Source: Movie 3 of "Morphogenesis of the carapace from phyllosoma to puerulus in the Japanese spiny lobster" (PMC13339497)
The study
The authors ask how the flat phyllosoma larva of Panulirus japonicus becomes a three-dimensional puerulus larva in a single molt, focusing on the carapace. They use micro-CT and electron microscopy of fixed animals, live video and computer models.

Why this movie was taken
It is part of the live observation of metamorphosis and covers the early stage, with attention to the carapace. One cultured, final-instar larva is filmed whole with an ordinary video camera (a Sony FDR-AX or an iPhone SE2; which one is not stated). No stain, fluorescent marker or experimental treatment is described; the image is ordinary visible-light colour against a dark background. Single panel. A red circle is drawn at a fixed place in the frame; its meaning is not explained, but it probably marks the region of interest, while the animal shifts in the frame. No clock or scale bar is seen in the first and last frames; playback speed and frame interval are not stated. Many frames are duplicates (about 279 of 1029 are distinct).

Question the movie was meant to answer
Does the carapace region change during the early stage of metamorphosis, and if so how, where and when?

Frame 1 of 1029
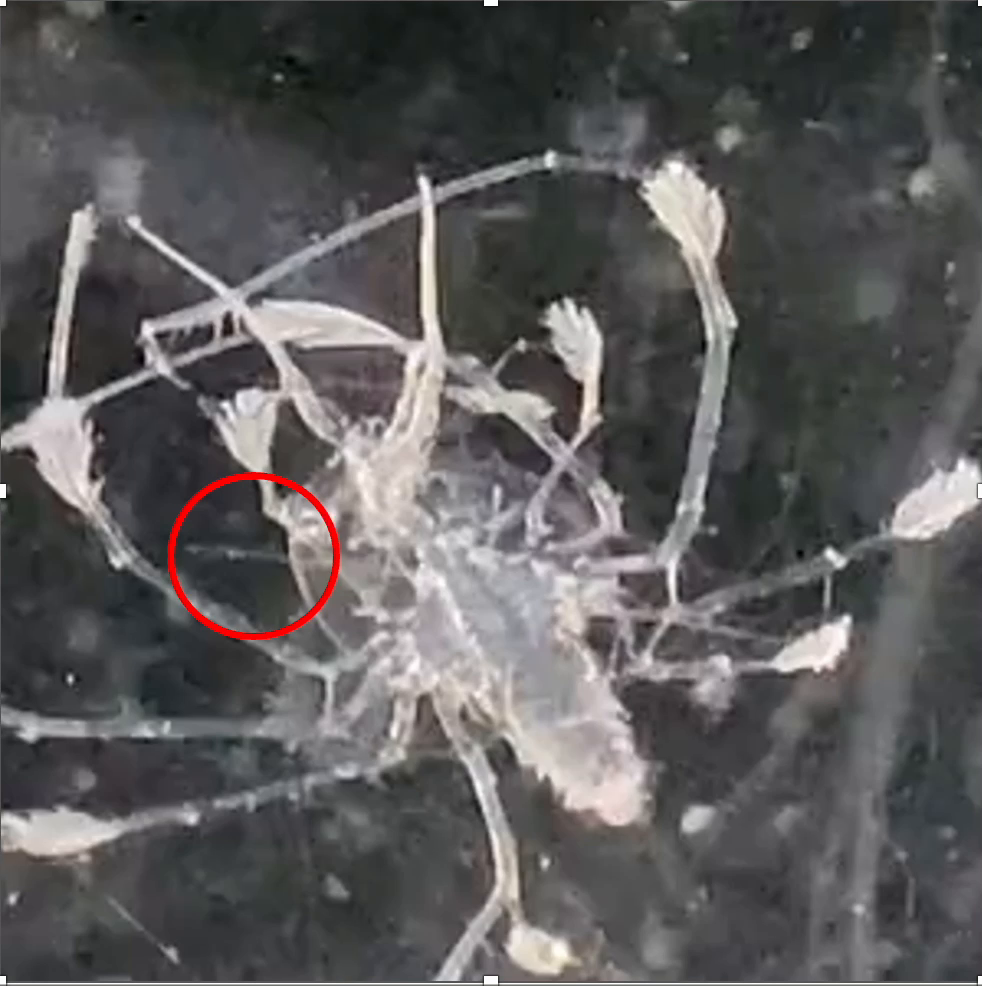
The animal is a final-instar phyllosoma, the transparent planktonic larva of a spiny lobster, probably already some way into the single molt that makes it a lobster-shaped puerulus. An intact phyllosoma carries a leaf-like head shield with the antennae at its front tip, far ahead of the legs, as the authors' film of the whole process shows before metamorphosis. Here the antennal bases lie close to the leg bases and dense, pale tissue is gathered along the head, thorax and abdomen, probably puerulus tissue inside the larval cuticle. Tilt shortens the view too, but seems unlikely to explain so compact a body. Slender limbs with bushy tufts (probably setose exopods) still radiate around it.

In crustacean premolt generally, the epidermis comes to lie under two cuticles, the new one against its cells and the old, detached one beyond an ecdysal space [PMC3335404]. For this species, the puzzle is how a flat sheet becomes a carapace curving down over the thorax. The movie tests whether the shield region changes early in that process, and where.

At this starting point the shield remains as thin film on each side of the dense midline: its curved edge, a single bright line, passes through the circled region beside the head, with dark background outside. One frame cannot show whether the epidermis beneath that edge has already detached.

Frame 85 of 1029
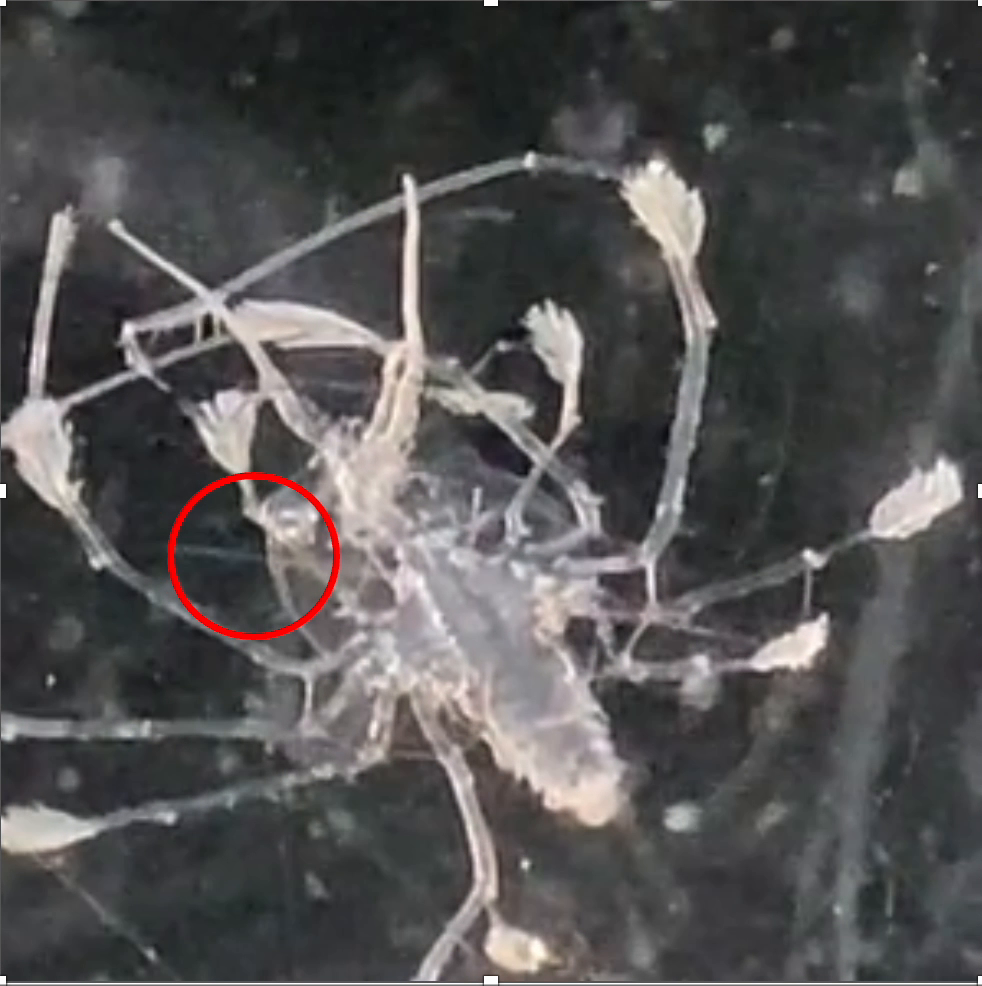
The larva does not visibly remodel its shield over this stretch, but most of it is a held still picture, so only the last part tests this. In that part the whole animal shifts together with the debris around it, and the fixed circle simply takes in a little more of the shield margin. That margin keeps the same curve from the side of the head to the leg bases, with no inward pull, and still reads as one line. The paler spot at its front end looks slightly clearer, but a change in focus could explain that.

The antennae, legs and abdomen also keep their relative positions, and the tufted exopods, which phyllosomas normally beat to swim, are held in the same pose. With so little live footage, this cannot establish that the larva is quiet. Any epidermal detachment under the transparent cuticle is either not under way or too subtle to see, so this serves as a baseline for judging later shield changes.

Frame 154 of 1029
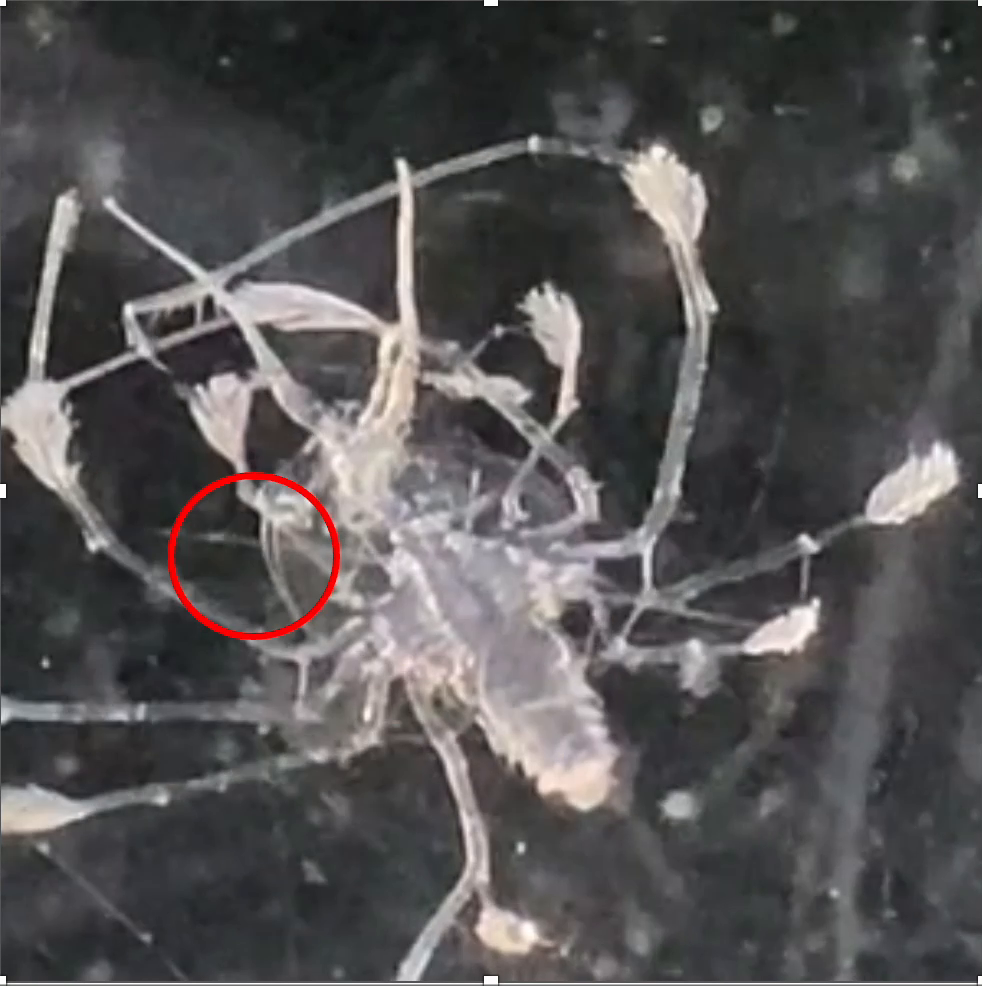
The shield epidermis is probably beginning to draw away from the old larval cuticle along the margin beside the head. Within the circled region, what read as one edge at the previous time point now resolves into two: a thin outer line that keeps the original curve, and a second line just inside it, with a narrow dark gap between. The split is faint at first, then visible in successive views. The likely reading is that the outer line is the empty old cuticle and the inner one the edge of retracting tissue. A tilt of the shield or sharper focus separating its upper and lower faces could look similar, so the inner line needs to keep moving inward to settle this.

The legs, exopods, antennae and abdomen hold their pose, and the overall shift is again shared with the debris. If it is real, this change is therefore local tissue withdrawal without visible limb movement, and the old shell has not visibly been shed.

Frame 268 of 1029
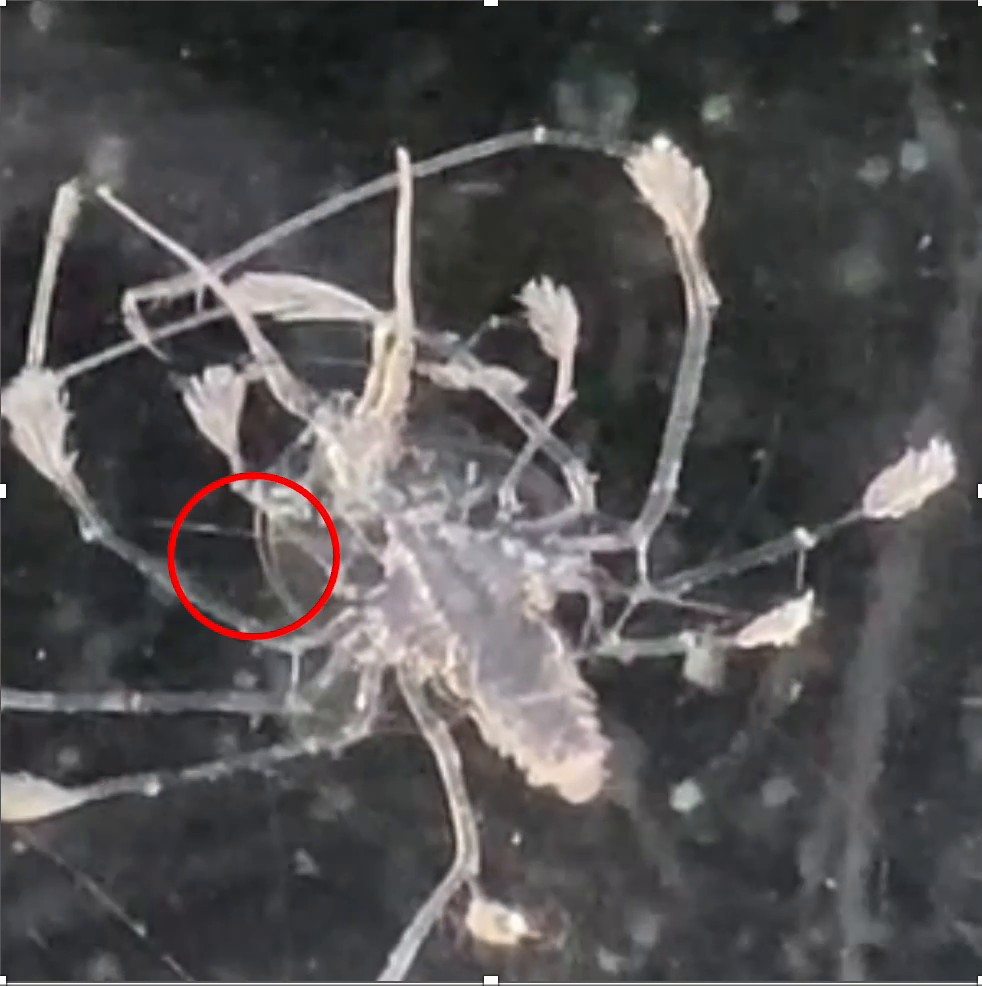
The shield margin beside the head keeps its double edge through this interval and the two lines draw further apart, so the split is unlikely to be a passing focus effect. Behind their front end the gap grows by roughly a quarter, and the split runs further back along the curve before the lines merge. The strip between them also darkens, while the film inward of the second line keeps its brightness. That is what epidermis leaving the edge of an emptying cuticle would look like, although a slow tilt separating the shield's two faces, or the margin from a limb beneath it, remains possible.

An oblique edge also crosses the grey sheet from the side of the head back toward a leg base. It could be a border or fold in the tissue, or a ridge of the body wall below. The withdrawal, if that is what it is, is slow and smooth. Legs, antennae and exopods keep their arrangement, with no visible heaving or split in the old shell, so any remodeling is probably confined to tissue beneath an intact cuticle.

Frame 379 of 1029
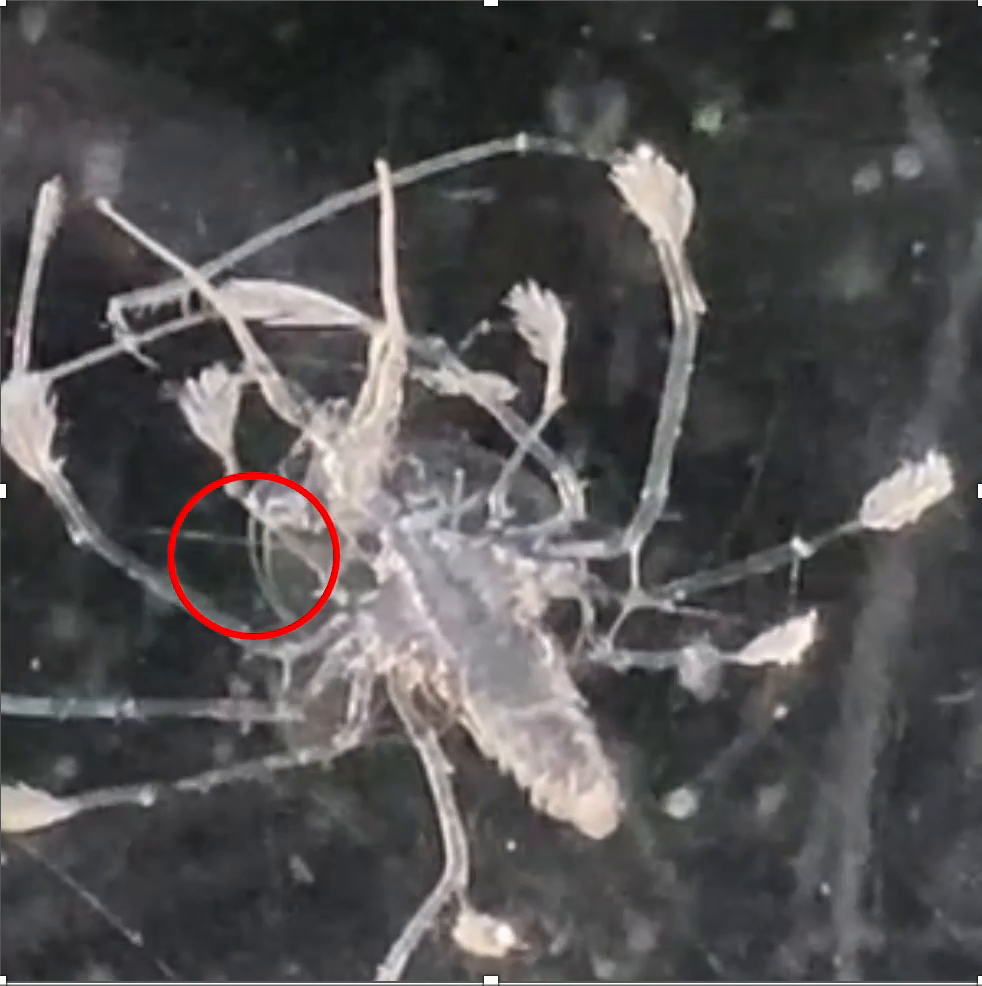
The shield tissue is probably withdrawing a little further from the old cuticle. Beside the head the two margin lines stand slightly farther apart than at the last time point, continuing the earlier slow widening. They are farthest apart just behind their front end and narrow steadily toward the leg bases, and the strip between them is darker. That favours retraction of epidermis inside its emptying cuticle over a fixed seam, though a slight tilt could also separate the lines.

The abdomen now moves too. From about the middle of the interval its tip shifts backward in steps, much more than the nearby legs and debris do, and the abdomen looks longer with its segments more distinct. The larva is probably straightening or extending it, perhaps by muscle action or hemolymph pressure, as crustaceans do when loosening an old shell; uncurling toward the camera plane could look the same. Late in the extension the short paired appendages between the antennae, probably antennules, also close up against the neighbouring antenna. The legs and exopods keep their splayed pose, and no split in the cuticle is visible.

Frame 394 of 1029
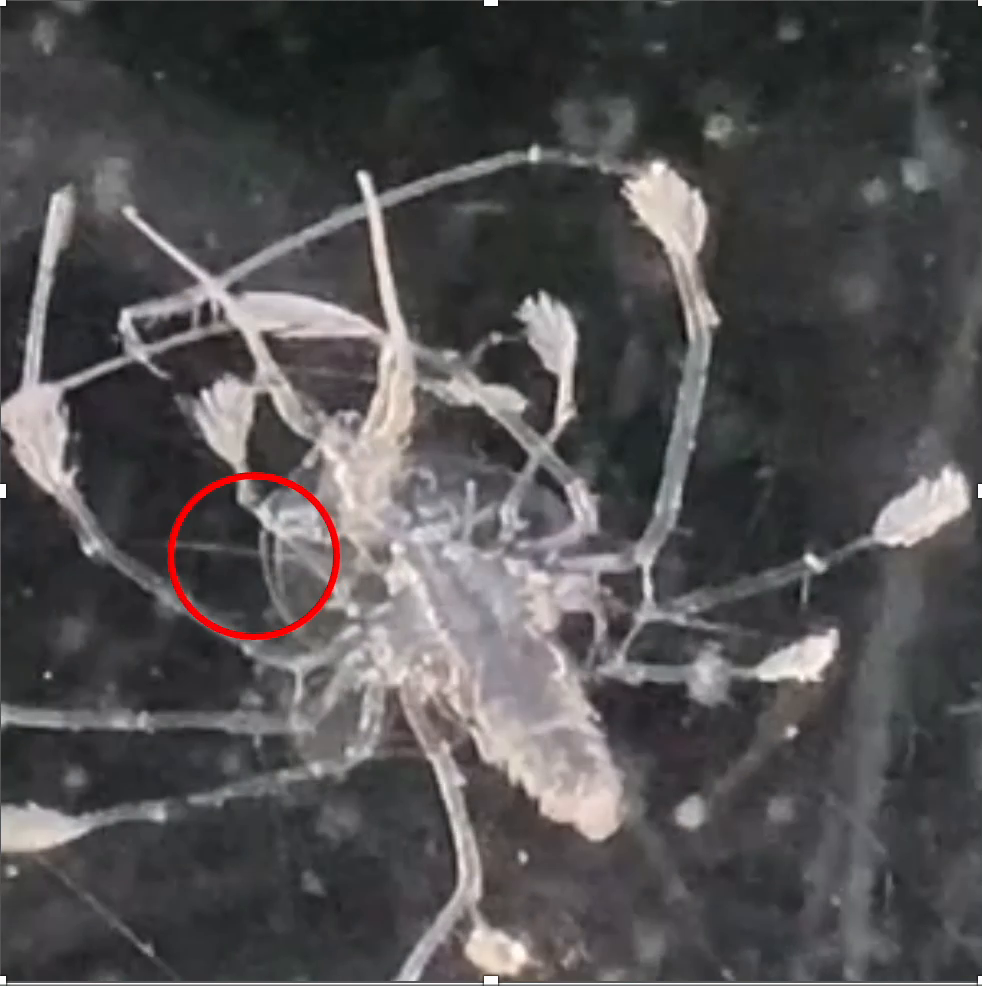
The larva is now moving its antennae and abdomen while its legs stay passive, which points to muscle activity of the kind crustaceans use to loosen an old shell. The antennal tips swing toward each other, the more forward-pointing one much further, and it keeps swinging through the interval without coming to rest. The exopods and splayed legs do not converge in the same way, so this is movement of the antennae and not just the slight shared shift of animal and debris. The tissue inside could be pulling its old sheaths inward, but an ordinary antennal movement would look the same.

After holding its extension briefly, the abdomen starts to draw forward: its tip lags behind the shift of the body and it looks a little shorter. This partly reverses its earlier extension, suggesting flexing or contraction rather than steady lengthening, although a tilt could also shorten it in view.

The shield keeps its double margin without a clearly wider gap. The strip between the lines has, however, darkened almost to the level of the surrounding water, as expected if tissue has left it. No split in the old cuticle is visible.

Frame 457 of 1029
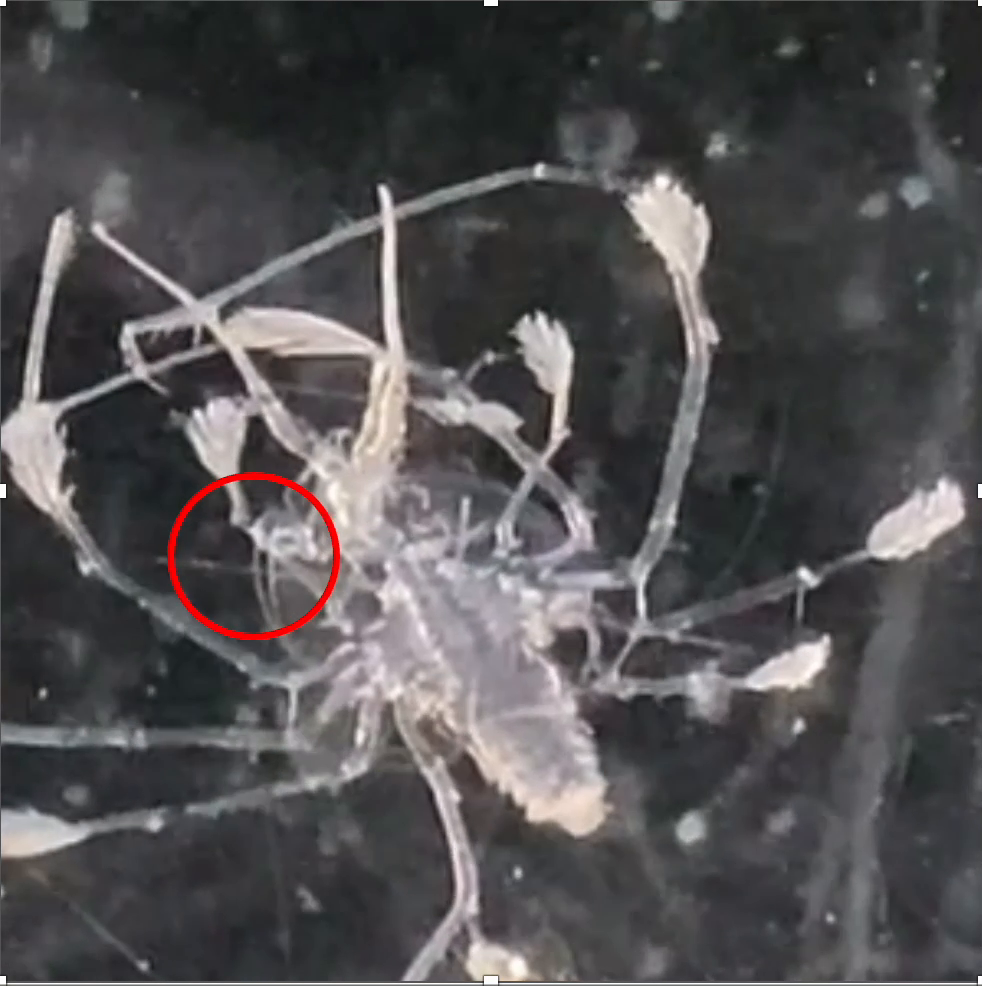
The larva first completes the inward swing of its antennae, in about the first quarter of the interval, and then swings them apart again. The more forward-pointing antenna turns back last, returns quickly at first and is still creeping outward at the end. The splayed legs and tufted exopods show no matching spread, so this is more than the small shared shift of animal and debris. Because the swing reverses so readily, it weakens the idea that tissue withdrawal was drawing the antennal sheaths together. Muscles are probably moving them back and forth, though pressure from the tissue within could contribute.

The abdomen draws further forward throughout, ending shorter than it was before it extended, with more compact segments. The antennae therefore reopen while the abdomen is shortening. Such flexing could pump hemolymph forward and loosen the old shell, as in other molting crustaceans, but tilt could also foreshorten it.

The shield margin keeps its double line without a clearly wider gap. Movement therefore continues in the antennae and abdomen while shield retraction shows no measurable advance, and no cuticle split is visible.

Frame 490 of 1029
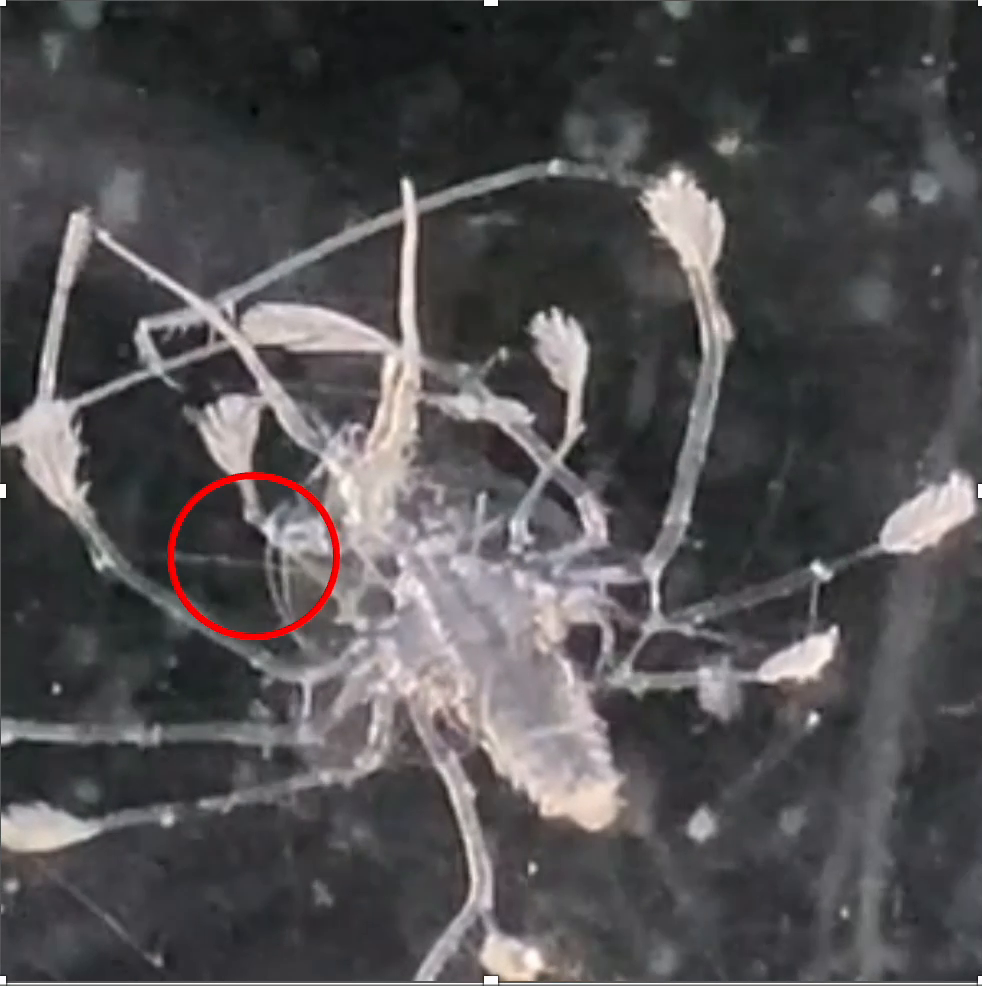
The larva continues to spread its antennae, but only slightly and gradually. One tip moves farther than the general shift while the other lags behind it, so their separation grows although legs, exopods and debris drift together. Both tips moving outward fits slow movement by the antennae better than drift of the animal. Muscles or hemolymph pressure could drive it, and nothing here separates the two.

The abdomen now moves with the body and keeps its length, so its earlier forward flexing has paused. Such stop-and-start effort would fit intermittent loosening of an old shell, although ordinary posture changes remain possible.

The shield margin keeps its outer and inner lines, farthest apart just behind their front end and narrowing toward the leg bases. Both shift along with the body, with at most a slight further widening. The epidermis has probably slowed its withdrawal almost to the limit of what can be seen, and the old cuticle still shows no split.

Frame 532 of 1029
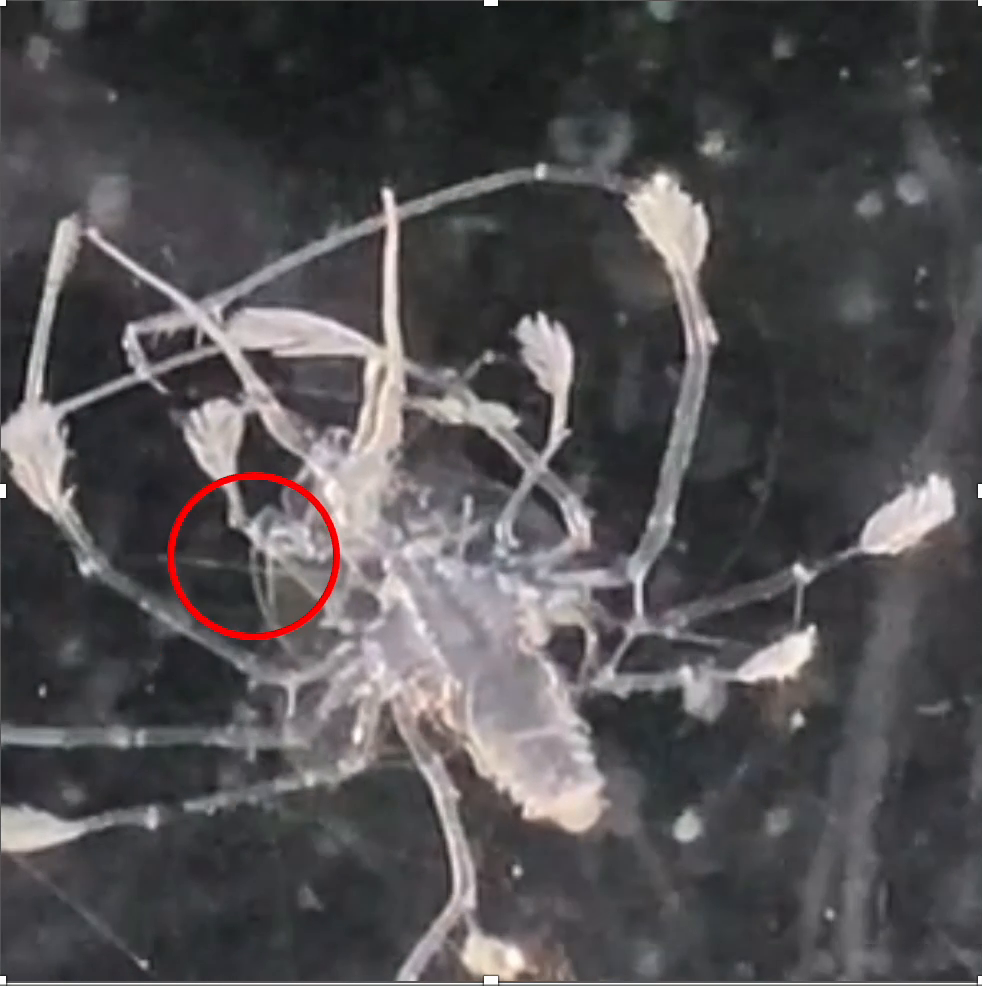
The larva is mostly at rest over this interval, so the slow antennal spreading has stopped. The antennal tips hold roughly their last separation, and any small return inward is no larger than the slight changes in the legs' spacing as animal and debris drift together. The abdomen also follows the body without clear lengthening or drawing forward. Its earlier flexing therefore looks intermittent rather than a sustained push toward shedding.

The shield epidermis shows no clear further withdrawal. The inner line shifts with the outer cuticle line, leaving a similar gap. Its rear part has become faint, so that it now looks more like a straight strand ending short of the outer line than a second margin joining it. It could be the last of the tissue edge seen end-on, or a slender limb under the shield, like the short rod visible beneath the shield on the other side of the head. The oblique edge across the grey sheet stays where it was. The separation already present persists without visible muscular effort, while slow cell or cuticle changes beneath the intact shell would be hidden. No split in the old cuticle is visible.

